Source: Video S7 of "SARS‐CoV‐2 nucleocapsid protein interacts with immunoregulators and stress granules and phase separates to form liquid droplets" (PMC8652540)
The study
The authors look for human proteins that bind the viral nucleocapsid protein (NCAP) in A549 lung cancer cells, and examine the physical behaviour of purified NCAP mixed with RNA, with the stress granule protein G3BP1 as a comparison.

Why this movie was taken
It is part of the test-tube work; there are no cells in it. Recombinant GFP-tagged NCAP, made in bacteria, was mixed with total RNA from arsenite-treated A549 cells (the assay uses 60 µM protein and 0.05 µg/µL RNA) and placed as a drop on a glass-bottom dish. The caption calls the objects GFP-NCAP droplets. Single panel, greyscale phase contrast; GFP fluorescence is not shown. Methods give 0.5 s between images for droplet movies lasting 5 or 20 min, but 308 frames does not match exactly, so timing is uncertain. No clock or scale bar. Video S8 is the matching RFP-G3BP1 movie; no label in the frames separates the two, so identification rests on the caption.

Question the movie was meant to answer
How do the droplets behave over time, individually and when they come near one another?

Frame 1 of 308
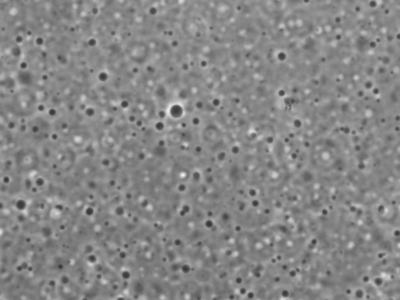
Recombinant GFP-NCAP and total RNA, which is mostly ribosomal RNA, have already demixed into many small condensates suspended in a protein-poor solution. NCAP normally packages the viral genome. Other work shows that it has two folded domains, one binding RNA and one dimerizing, joined and flanked by flexible, positively charged stretches. Each dimer can therefore grip several RNA sites, and each long RNA can hold many dimers, so weak multivalent contacts probably build the network inside each droplet. With no cells present, nothing here depends on ATP, enzymes or transport: diffusion, settling, surface tension and molecular exchange should govern what follows.

In phase contrast the in-focus droplets are dark because they are optically denser than the solution, consistent with concentrated protein and RNA; the pale, ringed spots are probably similar droplets above or below focus. Most in-focus droplets are round, as surface tension would make a liquid, but a single frame cannot exclude rounded gels. Most are small, with one clearly larger droplet among close neighbours, so growth has been uneven, by fusion or by uptake of material. Several droplets lie in close pairs. The test is whether such neighbours merge and relax into one sphere, stick without merging, or drift apart.

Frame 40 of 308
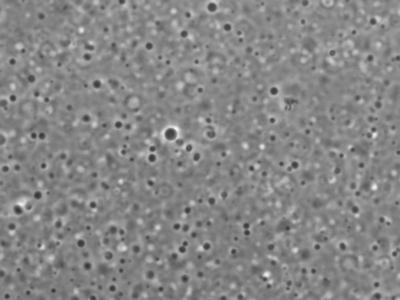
The condensates are being carried by slow flow through the liquid, while their contacts produce no clear fusion. Most drift the same way at different speeds: the largest droplet lags its small neighbours, and one near the edge of the field barely moves. Stage drift would shift them all equally, so the liquid is probably shearing (convection or evaporation from the drop), with slower droplets nearer the glass or stuck to it.

One touching pair travels together and changes orientation, yet keeps its two-lobed outline throughout, about 20 s if images are 0.5 s apart. Beside the largest droplet, a small one closes on its neighbour, then rides next to it as a separate sphere. A runny liquid of this size should merge within seconds of true contact, so a viscous or gel-like interior, or charged surfaces that resist merging, are plausible. Overlap at different depths could also mimic contact. The largest droplet shows no obvious growth.

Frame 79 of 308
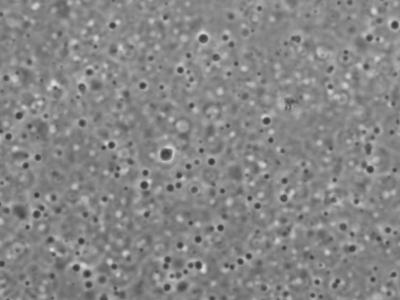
The condensates keep shearing past one another, and most encounters still end in passing, not fusion. The largest droplet has just met the clearest candidate for a merger. A faster small droplet catches up with it from upstream, stops being visible as a separate sphere, and leaves the big droplet with an angular shoulder. This could be early coalescence slowed by a viscous interior, or the small droplet crossing at another depth; relaxation to a larger sphere or re-emergence will decide.

Depth crossings do happen: a pale, out-of-focus droplet crosses the larger member of a neighbouring pair and leaves it looking unchanged. That pair moves apart, so its members were never firmly stuck. Another close pair, farther downstream, turns from end-on to nearly side-on to the flow and opens slightly, as shear would do to unbonded neighbours.

The nearly immobile droplet near the edge becomes a broader, dimmer patch in place, and the patch is oval and uneven, not round. Spreading on the glass would suggest liquid-like material and explains that shape better than simple loss of focus, though droplets passing over it could also distort its outline.

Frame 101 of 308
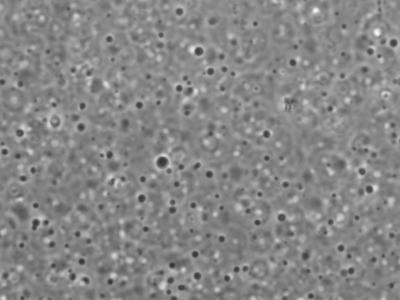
The merge candidate on the largest condensate is a passage, not a fusion. The small droplet can be followed without a break as a lobe that moves along one flank of the big droplet, from its upstream edge to its downstream edge, over about 15 s (at 0.5 s per image), and then leaves it as a separate sphere. The lobe keeps to the rim instead of crossing straight over, so the small droplet probably slid around the big one in contact or near-contact without being absorbed, although a crossing at another depth is not excluded.

A second encounter shows the same order. A small droplet reaches a medium one from upstream, overlaps it as a pale droplet seems to cross, and a lobe then protrudes downstream.

A different outcome may be starting beside the largest droplet. One small condensate catches up with another, their edges join into a dumbbell, and within about 4 s the waist fills to leave a short rod about 1.6 times longer than wide. The rod turns as one body. This is what slow coalescence would look like, and also what a stuck doublet would look like, so rounding up is the test. Below, another small pair swings into line with the flow and draws close without merging.

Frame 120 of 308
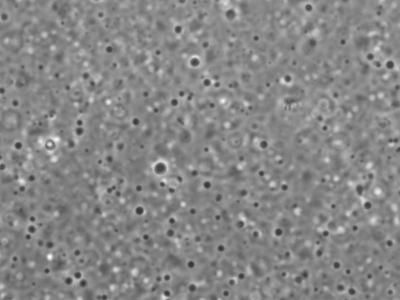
Two encounters between condensates now look like real coalescence, while shear keeps separating most other neighbours. The short rod beside the largest droplet turns as one body and rounds up over about 10 s after first contact (at 0.5 s per image), leaving one nearly round droplet. A doublet turning end-on could imitate this, so it must stay single.

Nearer the downstream edge, a small droplet drifts up to a medium one, and a neck forms between them. The pear-shaped body then becomes round within about 4 s, although their relative drift before contact was too slow to hide one behind the other that quickly. Surface tension drawing two liquid droplets together would do this, and the small one does not reappear in this interval. Other work finds that nucleocapsid-RNA condensates can fuse, but slowly (PMC7820290).

Elsewhere contacts reverse. The two-lobed pair resolves into two round droplets with a clear gap. Below the largest condensate, the two small droplets that had lined up with the flow reopen, and the small sphere that passed the largest droplet keeps moving away. Left of the largest, a faster condensate closes most of the gap to a slower one.

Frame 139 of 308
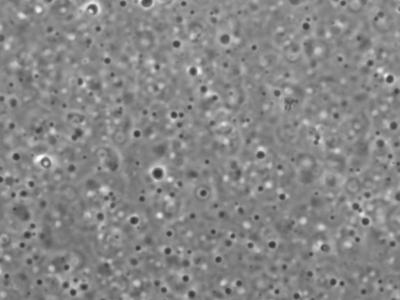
The condensate pair that was closing left of the largest droplet has now given a fairly clear passage without fusion. The faster, smaller droplet reaches the slower one from upstream, and their outlines combine into one round profile. Within a few seconds (at 0.5 s per image) a lobe reappears on the downstream side. A liquid droplet that had merged would not be expected to separate again under such gentle flow, so the two probably crossed at different depths or slid past each other. They remain in close contact or overlap, so weak sticking is still possible.

The two bodies that rounded up earlier behave differently. The one near the downstream edge stays a single sphere throughout. The one beside the largest droplet also stays single, slows almost to a stop, then widens into a dim patch at the end of the interval, as if it had reached the glass. Neither gives back its partner, which strengthens the case for coalescence.

Near the downstream edge, other bodies look elongated and then round, but in these the fainter partner lags behind and dims instead of being drawn in. The largest condensate slows further and shows no growth.

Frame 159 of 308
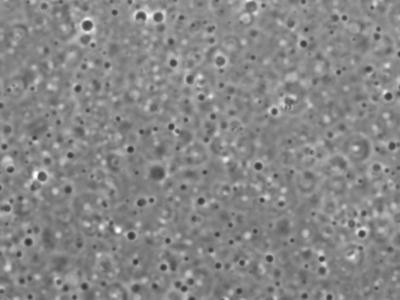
The largest condensate has now stopped while the suspension flows past it. It has been slowing since the start, as a droplet would when it sinks through shear toward the still layer at the glass, and being the biggest it should settle fastest. Once it stops it loses its bright rim and sharp edge, and its dark body roughly doubles in area. Nearby droplets stay crisp, so this is not a general focus shift. Spreading on the glass would widen and thin it in this way, as may have happened to the earlier edge droplet. Sinking just below focus would also blur it, and its outline is still fairly round, so wetting is plausible but unproven.

Apparent contacts again come apart. Toward the lower right, one overlapped body resolves into two round droplets in line with the flow. A tiny touching pair turns side-on and opens steadily. Two larger condensates entering from upstream travel side by side, their gap unchanged.

Over about 10 s (at 0.5 s per image), flow and probably settling dominate, and I see no new fusion.

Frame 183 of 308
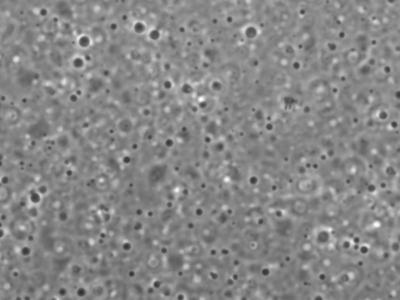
The stalled condensate now looks as if it is spreading on the glass. It stays in place while its neighbours drift by, and its dim patch reaches about three times the area of the in-focus sphere and becomes oval and lopsided. Simple loss of focus would leave a sphere round, so wetting becomes more likely, although pale droplets passing over it may distort the edge. It resembles other dim, stationary patches, which may be droplets that settled earlier.

More large condensates probably sink toward it. Toward the lower right, a large droplet goes from a pale ringed spot to a dark sphere while drifting slowly, and two more near the upstream edge sharpen similarly. Sinking explains both changes if the focal plane lies just above the glass, but a vertical flow could also do it.

Crowding does not produce merging. Beside the newly focused droplet, four small condensates bunch together and remain four distinct spheres. The side-by-side larger pair turns obliquely with its gap almost unchanged, and another upstream pair opens. After roughly 12 s more (at 0.5 s per image), close approach alone is clearly not enough for fusion, although not every neighbour need be touching.

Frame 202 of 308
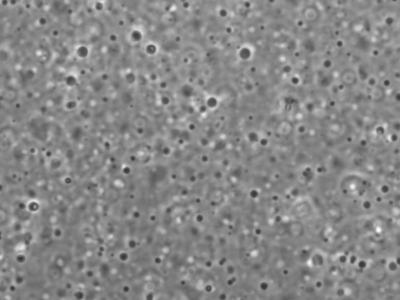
The settling explanation for the condensates now gains support, because a second one repeats the sequence of the formerly largest droplet. Near the middle of the upper half, a medium condensate sharpens, stops, and fades into a dim patch over several seconds, while its neighbour drifts on. Close by, a pale ringed droplet darkens into a crisp sphere, probably sinking into focus behind it. Droplets therefore seem to pass through the focal plane and come to rest just below it. The first patch is now distinctly elongated and irregular, which favours spreading on the glass, whereas the second is still roughly round and could simply be out of focus.

Shear still separates neighbours: the two large condensates at the upper left move well apart, and the other large pair turns and opens slightly.

Near the left edge, a smaller droplet reaches a larger one and their outlines become a single round body with a bright centre for the last few seconds. Fusion is possible, but the bright centre could be an out-of-focus droplet lying over it. The bunched small droplets at the lower right remain distinct.

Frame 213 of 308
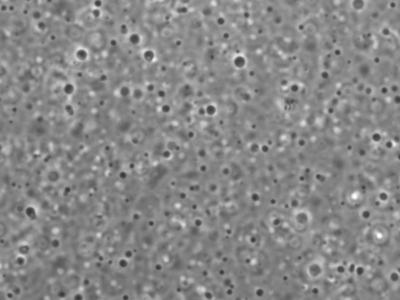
The left-edge fusion candidate has lost its single round outline, so coalescence is again unconfirmed. The bright-centred body becomes dark and lopsided, with a lobe on its downstream side. Two condensates crossing at different depths would do this, although slow sliding contact or incomplete merging remains possible. Toward the right, another apparent clump resolves into distinct small droplets as a dim body behind them fades, which also favours overlap.

More large condensates seem to be sinking into focus. Two ringed bodies at the lower right sharpen into darker, rounder cores. Two nearby bodies with bright centres change their halos without becoming crisp spheres, so their depth is unclear. The second stalled droplet stays put as a dim patch, consistent with resting on or sticking to the glass.

The row of small droplets keeps its separate members even as one gap narrows. Over about 5 s (at 0.5 s per image), proximity alone still does not produce clear fusion.

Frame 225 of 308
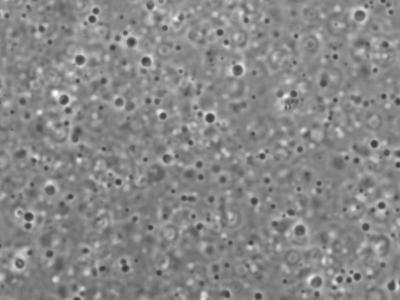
The condensates still mostly separate after apparent contact. The lopsided body near the left edge has resolved into a dark sphere with a smaller one clearly downstream, so fusion there is now very unlikely. Further upstream on the same side, a two-lobed body also comes apart: one member moves ahead and blurs while another stays near the larger droplet behind. Crossing at different depths, or contacts too weak to resist shear, would explain both.

Just below the first pair, two droplets overlap to form one ringed body, but its mottled core suggests superimposed spheres as readily as merging. The small clustered droplets at the lower right shift past one another and stay distinct.

One large ringed droplet at the lower right darkens and sharpens, supporting settling. The two bright-centred bodies nearby instead break into dim, uneven patterns, so they are not simply droplets sinking into focus. Over about 6 s (at 0.5 s per image), no encounter here ends in a lasting single body.

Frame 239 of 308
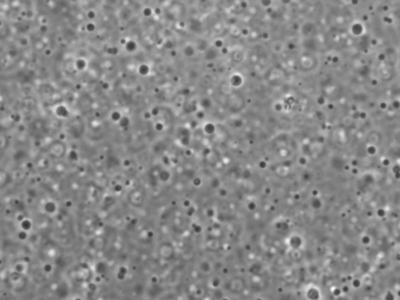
The condensates keep meeting as the flow shears them, and one encounter near the left edge is a new fusion candidate. A large droplet catches up with a smaller one just downstream, touches it, then shows only a lobe, and finally one dark, lopsided body. Coalescence slowed by a viscous interior would look like this, but so would overlap at different depths. The lobe is already shifting from the downstream edge toward the side, as it would if the small droplet were being overtaken, so the body must round up and stay single to count.

The ringed body with the mottled core, lower on that side, has broken up into a small dark droplet and a paler ringed one, favouring superimposed spheres over merging. The pair just above it separates further as it drifts.

Other close neighbours keep their identities. One pair right of the new candidate travels together, still two-lobed, so weak sticking or matched flow speeds are possible. A lower pair briefly looks like one compact body, then shows two lobes again. Over about 7 s (at 0.5 s per image), no merger is completed.

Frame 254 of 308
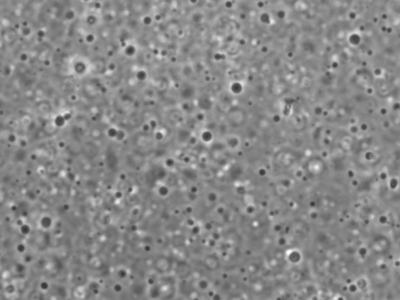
One pair of condensates now appears to fuse quickly. Next to the patch left by the formerly largest droplet, a small droplet and a slightly larger one touch side by side for several seconds and form a pear shape. Within about 2 s (at 0.5 s per image) they become one round, dark sphere with no bright centre. The speed of this collapse after a long contact suggests that a barrier delayed joining and surface tension then finished it, although overlap must be excluded by its staying single.

The left-edge candidate was not a fusion. The lobe on the large droplet moves around its side without a break and comes out upstream as a small sphere pressed against it. This is the original partner, overtaken without being absorbed, in contact or at a different depth.

The two-lobed pair to its right keeps its two lobes while swinging almost side-on, but one member fades as the other stays crisp, so they may lie at different depths. Toward the upper middle, two small droplets close up as they turn side-on and end as a short, elongated doublet that has not rounded. Near the lower left, a small droplet outruns its larger neighbour, as shear would cause.

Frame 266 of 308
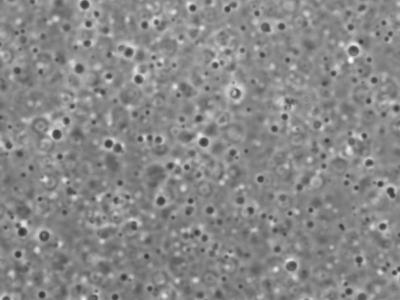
The shear pulls apart two more contact candidates, so these condensates were not firmly bonded. The large droplet near the left edge moves ahead of the small one pressed against its upstream side, and a clear gap opens by the end. The elongated doublet near the upper middle also reopens within a few frames into two unequal, separate spheres.

The pair that collapsed into one sphere beside the old settled patch behaves differently: it remains a single, round, crisp droplet for the whole interval, about 6 s (at 0.5 s per image), and no partner comes out. That fits true coalescence. It is barely moving now, so it is probably close to the glass.

Another pair stays close: the two-lobed pair turns obliquely with its spacing almost unchanged and both members in good contrast, so weak sticking and matched flow speeds are both possible. Just to its right, three small droplets move from a triangle into a nearly straight row without merging.

Toward the upper middle, a large droplet slows and its dark centre becomes bright inside a broad halo. It may be leaving focus, or a paler droplet may overlie it.

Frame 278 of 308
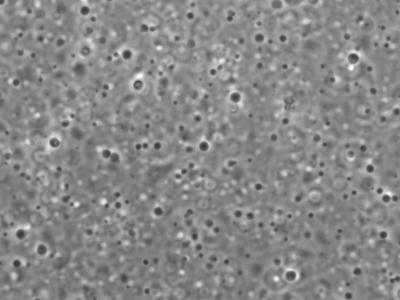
A condensate that had formed by apparent fusion now seems to wet the glass beside an older settled patch. The round sphere stretches toward the patch left by the formerly largest droplet, dims, and blends with it within about 3 s (at 0.5 s per image), and the patch takes on a larger, triangular outline. A liquid droplet joining or spreading against a film on the glass would do this; a rigid particle would stay round. Because it lies below focus, I cannot see whether the two really share one interior.

In suspension, apparent contacts keep reversing. The bright-centred droplet near the upper middle becomes a single dark, crisp sphere again with no obvious growth, which supports overlap. To its left, a large droplet overlaps a pale neighbour, which then slides off upstream. A two-lobed body at the right edge also turns side-on and opens.

A new candidate forms between the first two: a pale ringed droplet catches up with a dark one, and they become one round body with a bright centre, so it must stay single. The long-lived two-lobed pair keeps its lobes and spacing. Farther upstream at left, another large droplet stalls and blurs in place, consistent with settling.

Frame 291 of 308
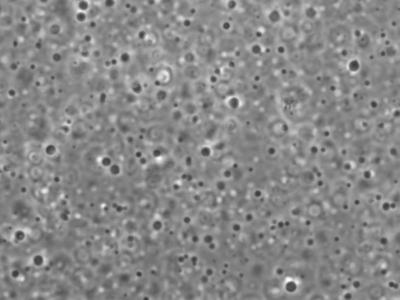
The flow has now opened the long-lived two-lobed pair of condensates, which argues against firm sticking. Its members stay touching while they turn obliquely, then separate over the second half of the interval to leave a clear gap. Similar flow speeds probably kept them together, although a weak contact that finally yielded would look the same.

The bright-centred fusion candidate near the upper left has also failed to stay single. Its round outline opens into a dark crescent, a pale lobe appears on the downstream side, and a smaller, lopsided dark body remains, as expected if two droplets crossed at different depths.

On the glass, the triangular patch becomes a more compact oval, as a relaxing film might, but a separate faint patch is left beside it. The droplet that stretched toward it may therefore have spread next to it instead of joining it.

To the left of the failed candidate, a small droplet catches up with one downstream until they form a short, elongated body, a new candidate that has not rounded. To its right, a pale disc brightens and drifts slowly; its depth is unclear. Over about 6.5 s (at 0.5 s per image), no suspended pair completes a merger.

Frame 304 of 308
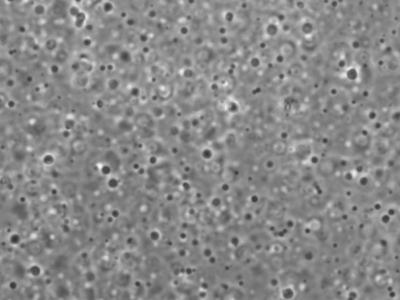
The condensates near the end of the movie are still carried by the flow, with no newly completed fusion. The short, elongated body I left as a candidate becomes nearly round for a few seconds (at 0.5 s per image), then turns pale-centred and lopsided. A doublet turning end-on or two overlapping droplets would explain this better than coalescence, though slow merging remains possible. At the upper left, two large droplets overlap into one bright-rimmed, lobed body beside a blurred neighbour; it has not rounded, and little movie remains to test it.

The once-touching pair lines up further with the flow, its gap widening. The pale disc slows and fades into an uneven patch without becoming a crisp sphere. A large droplet near the middle also lags its neighbours and loses its uniform dark core, perhaps as it settles.

So encounters usually end in passing or separation, and only the few earlier pairs that collapsed into one lasting sphere are good evidence for coalescence. Depth overlap still prevents a count of how many true contacts lead to fusion.

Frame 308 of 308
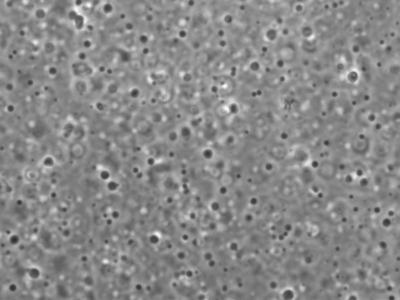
The condensates finish much as they began, carried along by the flow, and nothing fuses in the last moments. Two more apparent contacts open within about 2 s (at 0.5 s per image): a short rod right of centre resolves into two round droplets, and a small doublet above the middle separates into distinct spheres. Both were therefore close neighbours or weakly touching pairs, not coalescing bodies.

The lobed upper-left body has not rounded. Lower on that side, a larger droplet catches up with a small one and, as a pale body appears alongside, their outlines become a single lopsided form. Many earlier candidates reopened from this stage, and this one goes untested.

Across the movie, suspended droplets are mostly round, drift, and usually pass or part, but three small pairs joined into one round body that did not reopen, and droplets that slowed near the bottom widened into dim, often irregular patches. Together these favour a liquid that is slow to start merging, perhaps because of surface charge or a viscous RNA-protein network. Depth overlap keeps each single event short of proof.

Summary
GFP-NCAP and RNA had already demixed into condensates before frame 1. From other work, NCAP dimers and long RNAs can each bind several partners, so a multivalent network probably holds each droplet together. No cells or ATP-driven machinery are present. Most in-focus droplets are round throughout, consistent with surface tension.

Over about 154 s (if images are 0.5 s apart), flow carried the droplets at different speeds, repeatedly bringing neighbours together and separating them. Most encounters ended in passing: from frame 70 to 101 a small droplet moved along the rim of the largest one and left it. Three small pairs instead became one round body that did not reopen while followed (first contact or necking near frames 93, 104 and 249). The largest droplet slowed steadily from the start, stopped by about frame 140, and widened into a dim, irregular patch. A medium droplet repeated the stall and fading by frame 202, and near frame 270 a sphere stretched and blended into, or beside, the first patch.

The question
The movie answers partly. Individually, droplets stay mostly round, drift, and the larger ones tend to slow, stop and broaden, probably by settling and spreading on the glass. When close, they usually pass or separate: the left-edge body looked single at frame 202 and was two droplets by 225, and a long-lived pair that touched at frame 266 had a clear gap by 291. Coalescence looks real but uncommon: one necked pair was round in about 4 s and another in about 2 s, while a third took about 10 s. Other work reports slow fusion of nucleocapsid-RNA condensates (PMC7820290), and this study's own wetting movie (Video S9) shows GFP-NCAP droplets merging into larger, irregular patches. Overlap at different depths, or a doublet seen end-on, keeps any single event here from being proof.

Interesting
First, contact rarely leads to merging, yet merging is quick once it starts. In the clearest case a pair touched for several seconds and then collapsed within about 2 s (frames 249-253). This suggests a barrier at the surface, perhaps charge or slowly rearranging RNA, more than a solid interior. Confidence is moderate that these pairs fused, low for the cause. Bringing droplets together with optical tweezers while varying salt, RNA dose and droplet age would test it; FRAP would measure internal mobility.

Second, stalled droplets spread. The largest one's dark area roughly tripled and lost its round outline (frames 140-196), which simple defocus does not explain. Confidence is high for settling, moderate for wetting, because passing droplets overlie the patches. Confocal z-stacks on bare and passivated glass would settle it.

Third, well-focused medium-to-large droplets become commoner, from about 20 per frame early to about 35 at the end. Settling or inflow from elsewhere in the drop could explain this; so could coarsening by fusion or uptake of dissolved material. Confidence is high for the rise, low for its cause, since one focal plane cannot track the population. Volumetric imaging in a sealed, flow-free chamber would show whether total droplet number falls as mean volume rises.

